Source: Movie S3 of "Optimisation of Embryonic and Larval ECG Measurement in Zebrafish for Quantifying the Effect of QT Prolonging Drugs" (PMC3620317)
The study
The authors set up ECG recording with a glass electrode on the skin over the heart of zebrafish larvae that are not yet feeding, and test whether it can be used to screen drugs for effects on the heart.

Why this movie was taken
It accompanies the drug tests. It shows a wild-type (AB*) larva, 3 days post fertilisation, before and after 45 minutes in 50 µM haloperidol, an anti-psychotic that binds hERG, a potassium channel used in ventricular repolarisation. The zebrafish heart has two chambers, an atrium and a ventricle. The frames look like ordinary transmitted-light colour video of the whole animal, with no fluorescent marker described. One panel; the before and after parts appear to follow one another, but the switch point is not stated. Larvae in the study were generally anaesthetised with MESAB first and recorded at about 21 °C; this is not stated for the movie itself. No clock or scale bar is seen in the supplied frames; frame interval and playback speed are not given.

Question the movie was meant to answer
How does the beating of the heart compare before and after haloperidol, if it differs at all?

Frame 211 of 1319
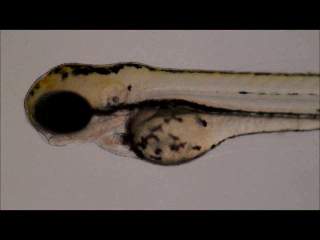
The heart of this 3-day larva is a two-chambered pump lying beneath the head, against the front of the yolk. In zebrafish generally, pacemaker cells at the venous inflow fire first and the atrium contracts. The impulse slows at the atrioventricular canal, then the ventricle contracts and ejects blood toward the gills and body. Before each new beat, ventricular muscle must repolarise, partly through potassium current carried by hERG-type channels. Haloperidol binds hERG, so the experiment asks whether slower ventricular repolarisation changes the beat. If the ventricle stays refractory too long, it could miss some atrial impulses, a 2:1 block known from other hERG blockers in larvae.

Here the larva looks healthy: its trunk is straight, the ear holds clear otoliths, and a large yolk still feeds it. Haemoglobin in pooled red cells tints a patch inside the heart region, so at least one chamber contains blood; its forward position suggests the ventricle, though the chamber border is not sharp. The pericardium is thin and only modestly rounded, with no gross oedema to suggest failing output. The title that opens the movie, "Control 3dpf prior to treatment", makes this the undrugged baseline. This is its first frame, so rate, rhythm and chamber coordination are still to be seen.

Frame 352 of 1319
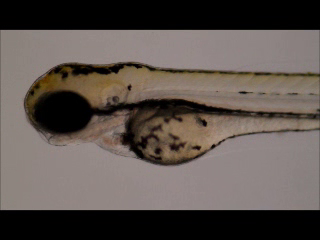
The untreated heart is beating steadily and moving blood between its chambers. The haemoglobin-tinted pool does not stay put: it gathers compact and dark beside the yolk, spreads forward, and then the forward part pales before the next gathering. This repeats about every 15 frames, roughly nine times in this stretch. By the current frame the blood is paler and more spread out. The forward pool is probably the filled ventricle and the rear pool the filling atrium, which supports the earlier reading, although overlapping chambers still hide the border.

Underneath, atrial contraction probably pushes blood through the atrioventricular canal into the relaxed ventricle, which then ejects it while the atrium refills from the veins. Each rear gathering is followed by one forward filling and emptying, with none missed, as expected of 1:1 conduction. Without a known playback speed the cycle gives no rate in beats per minute.

The trunk stays still while the heart works, consistent with anaesthesia, and the pericardium does not swell.

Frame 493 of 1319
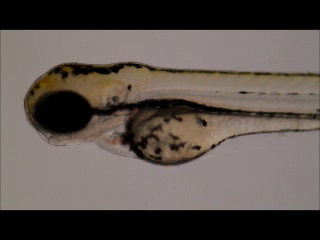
The heart keeps cycling between filling and emptying without a pause, with no visible sign of failing. Blood fills the forward chamber, probably the ventricle, as a broad haemoglobin-tinted pool; that chamber then pales and refills to a similar extent, about nine more times at the same interval of some 15 frames. At the current moment the tint is compact beside the yolk while the forward part is pale, as expected if the ventricle has largely emptied and the atrium is holding returning blood.

Such regular refilling implies that the ventricle recovers and relaxes in time for every beat, so repolarisation is keeping pace with the pacemaker. No ventricular beat is dropped after a rear filling, which continues to favour 1:1 conduction.

The larva's posture and pericardial outline are unchanged, as expected of one continuous baseline recording.

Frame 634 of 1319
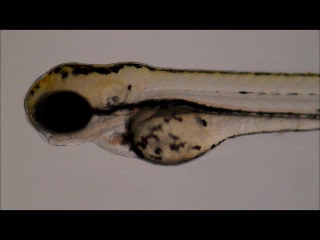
The two chambers keep passing blood from one to the other in a fixed sequence, so the pump looks stable. On every cycle the haemoglobin-tinted pool gathers beside the yolk in the probable atrium, and about 3 frames later, a fifth of a cycle, it is at its fullest in the probable ventricle, reaching much the same extent each time. At the current moment the blood is again compact at the rear and the forward chamber is pale, as expected when the ventricle has just emptied and the atrium is about to deliver its blood.

This order and short lag fit an atrial push followed by ventricular filling and then ejection. A ventricle that missed atrial impulses should stay full while the atrium refills behind it; that never happens here, and the cycle stays near 15 frames, so the baseline is a regular 1:1 rhythm as far as blood movement can show.

The larva's posture and thin pericardium are unchanged, and there is no drug effect to judge yet.

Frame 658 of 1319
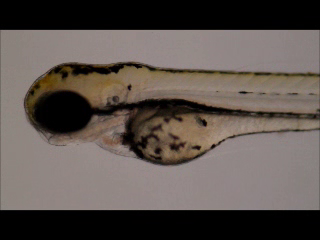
The heart completes one full pumping cycle and is well into the next, showing clearly the order in which blood passes between the chambers. Haemoglobin-tinted blood first sits compactly beside the yolk, probably in the filling atrium. It then spreads into a broad pool reaching forward and remains there as the rear part thins, as expected when the atrium pushes it into a relaxed ventricle. The forward chamber then pales and shrinks, which fits ventricular ejection, before blood gathers at the rear and the sequence repeats, about 15 frames later.

Each rear filling is followed by one forward filling and emptying, as in all of the roughly 29 baseline cycles so far, so the untreated heart shows 1:1 conduction. The ventricle repolarises in time for each atrial impulse. Without a known playback speed the cycle gives no absolute rate.

The larva's posture and pericardium are unchanged at the end of this baseline.

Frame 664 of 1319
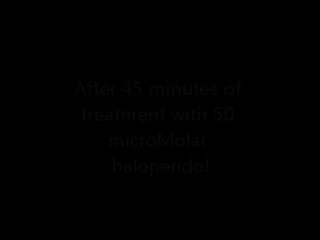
The experiment now passes, unseen, from baseline to drug treatment: a title announces 45 minutes in 50 µM haloperidol, so the beating followed so far was the pre-drug baseline. No heartbeat is visible here, so no effect can be judged yet.

During the unfilmed exposure, the drug has probably crossed the thin larval skin and reached the heart muscle. In other work, haloperidol blocks hERG from within its pore, weakening the potassium current that ends each ventricular action potential. If that happens here, the ventricle would stay refractory for longer and could miss some atrial impulses.

The baseline to compare against is one forward filling and emptying per rear filling, about 15 frames per cycle and very regular. Two atrial fillings per ventricular ejection would indicate 2:1 block; both chambers slowing together would point instead to a pacemaker effect. Comparing rates also assumes that both parts play at the same speed.

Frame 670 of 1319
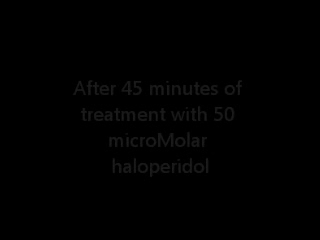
The heart stays out of view while the title announcing 45 minutes in 50 µM haloperidol remains on screen, so this interval says nothing new about rate, rhythm or chamber coordination.

The movie skips the exposure itself, so what follows can show the heart's state after treatment but not how it got there. If the ventricle is missing beats by then, the frames cannot tell whether block began suddenly once repolarisation became too slow, or followed a gradual slowing. Time alone is a second possible cause: 45 minutes under anaesthetic, if it was used here, or a change in temperature could slow the pacemaker without any hERG block. A general slowing would therefore be weaker evidence for a drug effect than a ventricle that drops beats while the atrium keeps its rhythm.

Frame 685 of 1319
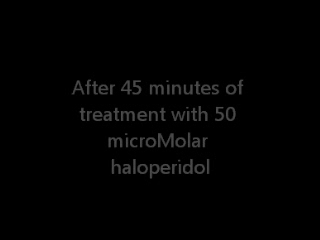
The heart is still hidden behind the title announcing haloperidol treatment, so the movie shows nothing new about its beating, and the baseline of one ventricular filling and emptying per atrial filling stands as the only evidence so far. The few frames between these two views do not represent the 45-minute exposure.

When the larva returns, the amount of blood in each chamber may be as informative as the timing. If the ventricle skips an atrial impulse, it should probably stay tinted with blood through a second atrial contraction, and blood may back up in the atrium. If the pacemaker has simply slowed, each atrial emptying should still be followed by one ventricular ejection, only at longer intervals. Neither outcome has been seen yet.

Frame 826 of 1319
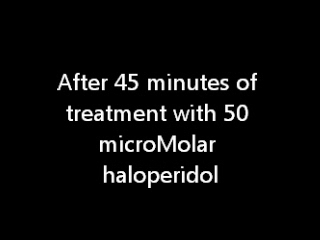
The larva and its heart stay out of view throughout this interval, with only the haloperidol title on screen, so the movie adds no evidence about rate, rhythm or chamber coordination. The baseline of one ventricular filling and emptying per atrial filling remains the only comparison.

One caution for what follows is that hERG may not be the drug's only target. In other work, haloperidol at micromolar concentrations also affects calcium and sodium channels. If it does so here, it could weaken contraction or slow conduction through the atrioventricular canal, so a dropped ventricular beat alone would not prove delayed repolarisation. The ECG, which records the interval from ventricular depolarisation to repolarisation, could help separate these causes; movement of blood shows only the mechanical result.

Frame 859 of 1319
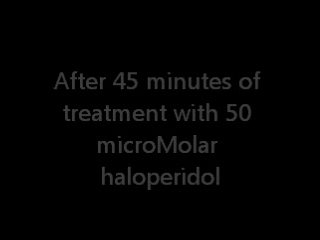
The heart is still unseen: the haloperidol title fades over this interval without the larva reappearing, so rate, rhythm and chamber coordination after treatment remain unknown. The fade suggests that footage of the treated heart is about to begin.

Atrium and ventricle will need to be followed separately when it does. In zebrafish generally, the pacemaker at the venous inflow sets the atrial rate, while each ventricular beat also needs conduction through the atrioventricular canal and muscle that has recovered from the previous beat. An atrium that keeps filling and emptying about every 15 frames while the ventricle ejects only every second time would place the fault downstream of the pacemaker, assuming equal playback speed. Several consecutive cycles would be needed to tell a fixed ratio from an occasional dropped beat.

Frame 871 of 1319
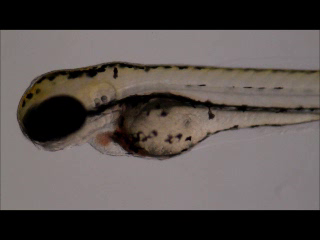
A treated heart now comes into view for the first time, and it still holds blood after 45 minutes in haloperidol. Haemoglobin tints a rounded pool in the forward chamber, probably a ventricle that is at least partly filled, while darker blood lies along the front of the yolk, where the atrium and venous inflow sit. Blood in both places could mean a normal moment of atrial-to-ventricular transfer, or blood waiting behind a ventricle that has skipped an impulse. One view cannot separate these.

The melanophores on the yolk, on the back of the head and behind the ear do not match those of the baseline larva. Such cells are unlikely to rearrange within 45 minutes, so this is probably a different larva, and differences from baseline may include individual variation.

The body shows no gross damage: the trunk is straight, the otoliths are clear, and the clear space around the heart is modest, without marked oedema. Any drug effect is therefore more likely to appear in rate or rhythm than in gross form, but no treated beat has yet been seen.

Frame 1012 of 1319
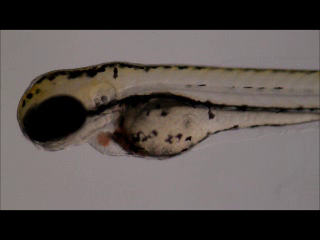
The treated ventricle now beats rarely and unevenly, and between beats it stays full. It contracts sharply twice, near frames 928 and 955, about 27 frames apart: each time the haemoglobin-tinted pool pales and shrinks within about 3 frames and refills over roughly the next 6. Before and after this pair the ventricle stays full and still, after it for some 55 frames, more than three baseline beats. By the current frame the neck of the ventricle is narrowing as the next contraction begins. Blood stays along the front of the yolk throughout.

So the muscle can still eject; what has changed is how often it is activated. Block of some atrial impulses after delayed repolarisation would do this, and the gaps, near two and four baseline cycles, would fit dropped beats. Slow or pausing pacemaker firing, or a paired extra beat followed by a pause, would fit too. Atrial beats cannot be made out against the pigmented yolk border. Halfway through the pair the refilled ventricle becomes patchily paler, perhaps blood arriving from an unanswered atrial beat, but that is a guess.

The pericardium has not swollen, so the change in pumping has not produced visible oedema.

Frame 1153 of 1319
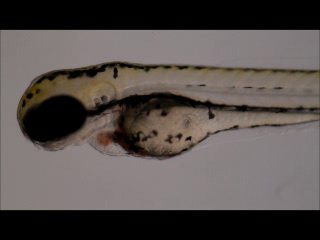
The treated ventricle repeats the same grouped rhythm: two contractions close together, then a long rest. The haemoglobin-tinted pool pales and shrinks near frames 1015 and 1042, rests filled for about 63 frames, and does so again near 1105 and 1135. The gap within each pair is 27–30 frames, about two baseline beats, and the rest is about four, so the ventricle ejects twice in the time of about six baseline beats. The second contraction of a pair empties the pool about as much as the first, so weak contraction does not explain the long filled stretches. In the current frame the ventricle is resting, and its broad pool joins the darker blood at the front of the yolk.

The fixed grouping argues against a simple slowing at one steady rate. It fits a ventricle that answers some atrial impulses and misses others, with the ratio alternating, as may happen when repolarisation is slow. Paired extra beats with a pause after them remain possible; prolonged repolarisation promotes such triggered beats in other work (PMC7844309). Without visible atrial beats the block is an inference. The pericardium shows no new swelling.

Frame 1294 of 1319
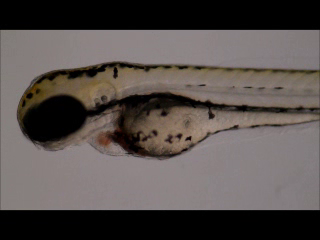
The treated ventricle keeps its paired rhythm: it contracts near frames 1195 and 1225, rests filled for about 63 frames, and contracts again near 1288. The current, slightly paler state is the ventricle refilling just after that beat. The whole pattern, pair plus rest, has now recurred about every 90 frames since treatment footage began, which is about six baseline cycles. Blood remains along the front of the yolk, and some tint persists when the ventricle pales, so residual blood is possible.

The ventricle therefore has no single cycle length: its gaps alternate between 27–30 and 60–63 frames, against a regular 15 at baseline. If the atrium still fired near the baseline interval, the ventricle would be answering every second and then every fourth impulse; if the pacemaker had slowed to about 30 frames, it would be missing one impulse in three. Either would be atrioventricular block of the kind expected from hERG block. A pacemaker that pauses, or a triggered second beat, could also give this spacing, and nothing moves visibly during the rests to decide between them.

The pericardium shows no oedema.

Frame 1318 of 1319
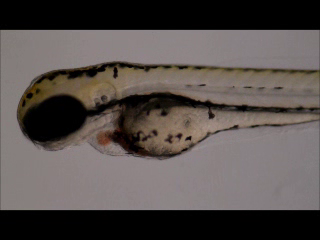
The treated ventricle rests through this last stretch, refilling after its beat near frame 1288 and then staying full. The haemoglobin-tinted pool recovers its depth within a few frames, then turns patchily paler and broader, as it did midway through the earlier pairs, without emptying over 24 frames. At baseline the ventricle would have emptied at least once in that time. The quiet is expected from the pattern already seen, since even the shorter gap between treated beats is 27–30 frames and the movie stops just as the second beat of a pair would be due.

The patchy paling begins about one baseline beat after the ejection. It may mark blood pushed in by an atrial beat that the ventricle does not answer, but swirling or residual blood would look similar, and the pigmented yolk border still hides the atrium.

Nine ventricular contractions occur in the treated part, about one per 45 frames on average, a third of the baseline frequency if playback speed is equal. The rhythm is slower and grouped, without gross oedema. Dropped ventricular beats after hERG block are the likely explanation, but the ECG is needed to confirm them.

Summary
The larval heart pumps in series: the atrium fills from veins beside the yolk and pushes blood into the ventricle, which ejects it and must repolarise before the next beat. Haemoglobin in red cells makes this visible. After a title naming the control, the untreated part (211–658) shows about 29 regular cycles, one every 15 frames. Each time blood gathered at the rear, probably in the atrium, spread forward about 3 frames later into the probable ventricle, and was ejected; no beat was dropped.

A second title (about 664–868) hides the 45-minute exposure. In the treated part (871–1318) the ventricle contracted only nine times, near frames 928, 955, 1015, 1042, 1105, 1135, 1195, 1225 and 1288. The beats came in pairs 27–30 frames apart, separated by rests of 60–63 frames with the ventricle full and still. Each contraction was brisk, and second beats emptied the chamber about as much as first beats. No gross oedema appeared.

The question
Yes, the beating differs clearly. The ventricle beats about a third as often after haloperidol (on average every 45 frames against 15) and the even rhythm is replaced by pairs and pauses. If the file plays at 30 frames per second, this is about 117 beats per minute before and 40 after.

The gaps are close to two and four baseline cycles, so atrioventricular block with an alternating ratio is the likely reading: ventricular muscle still refractory when many atrial impulses arrive. Block of one impulse in three from a slowed pacemaker is another form. In other zebrafish work, haloperidol gave 2:1 block at 5 µM, ventricular failure at 10 µM and heart failure at 50 µM (PMC7844309). The authors' terfenadine and pimozide movies, labelled AV block, show similar slowing, with short and long ventricular gaps alternating.

This movie alone does not prove block. Atrial beats are not visible against the pigmented yolk border, so a pausing pacemaker, or a triggered second beat followed by a pause, remains possible. The ECG would decide.

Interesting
The melanophores on the yolk and head occupy different positions before and after treatment, although in the terfenadine and pimozide movies the pigment pattern clearly matches. Different larvae are therefore probable here (fairly sure), although a view of the other flank is possible. A different animal could differ somewhat in rate, but is unlikely to explain paired beats. Filming one larva throughout, with a vehicle control, would test this.

Blood is denser along the front of the yolk in the treated larva than at baseline. The same increase appears within single larvae after terfenadine and pimozide, so blood backing up at the inflow when output falls is plausible (moderately sure). Tracking red cells and measuring flow would test it.

About 12 frames after the first beat of each pair the refilled ventricle turns patchily paler until the second beat. This could be blood from an unanswered atrial contraction (low confidence), or mixing. High-speed imaging with voltage or calcium reporters in each chamber would separate conduction block from pacemaker pauses and triggered beats.

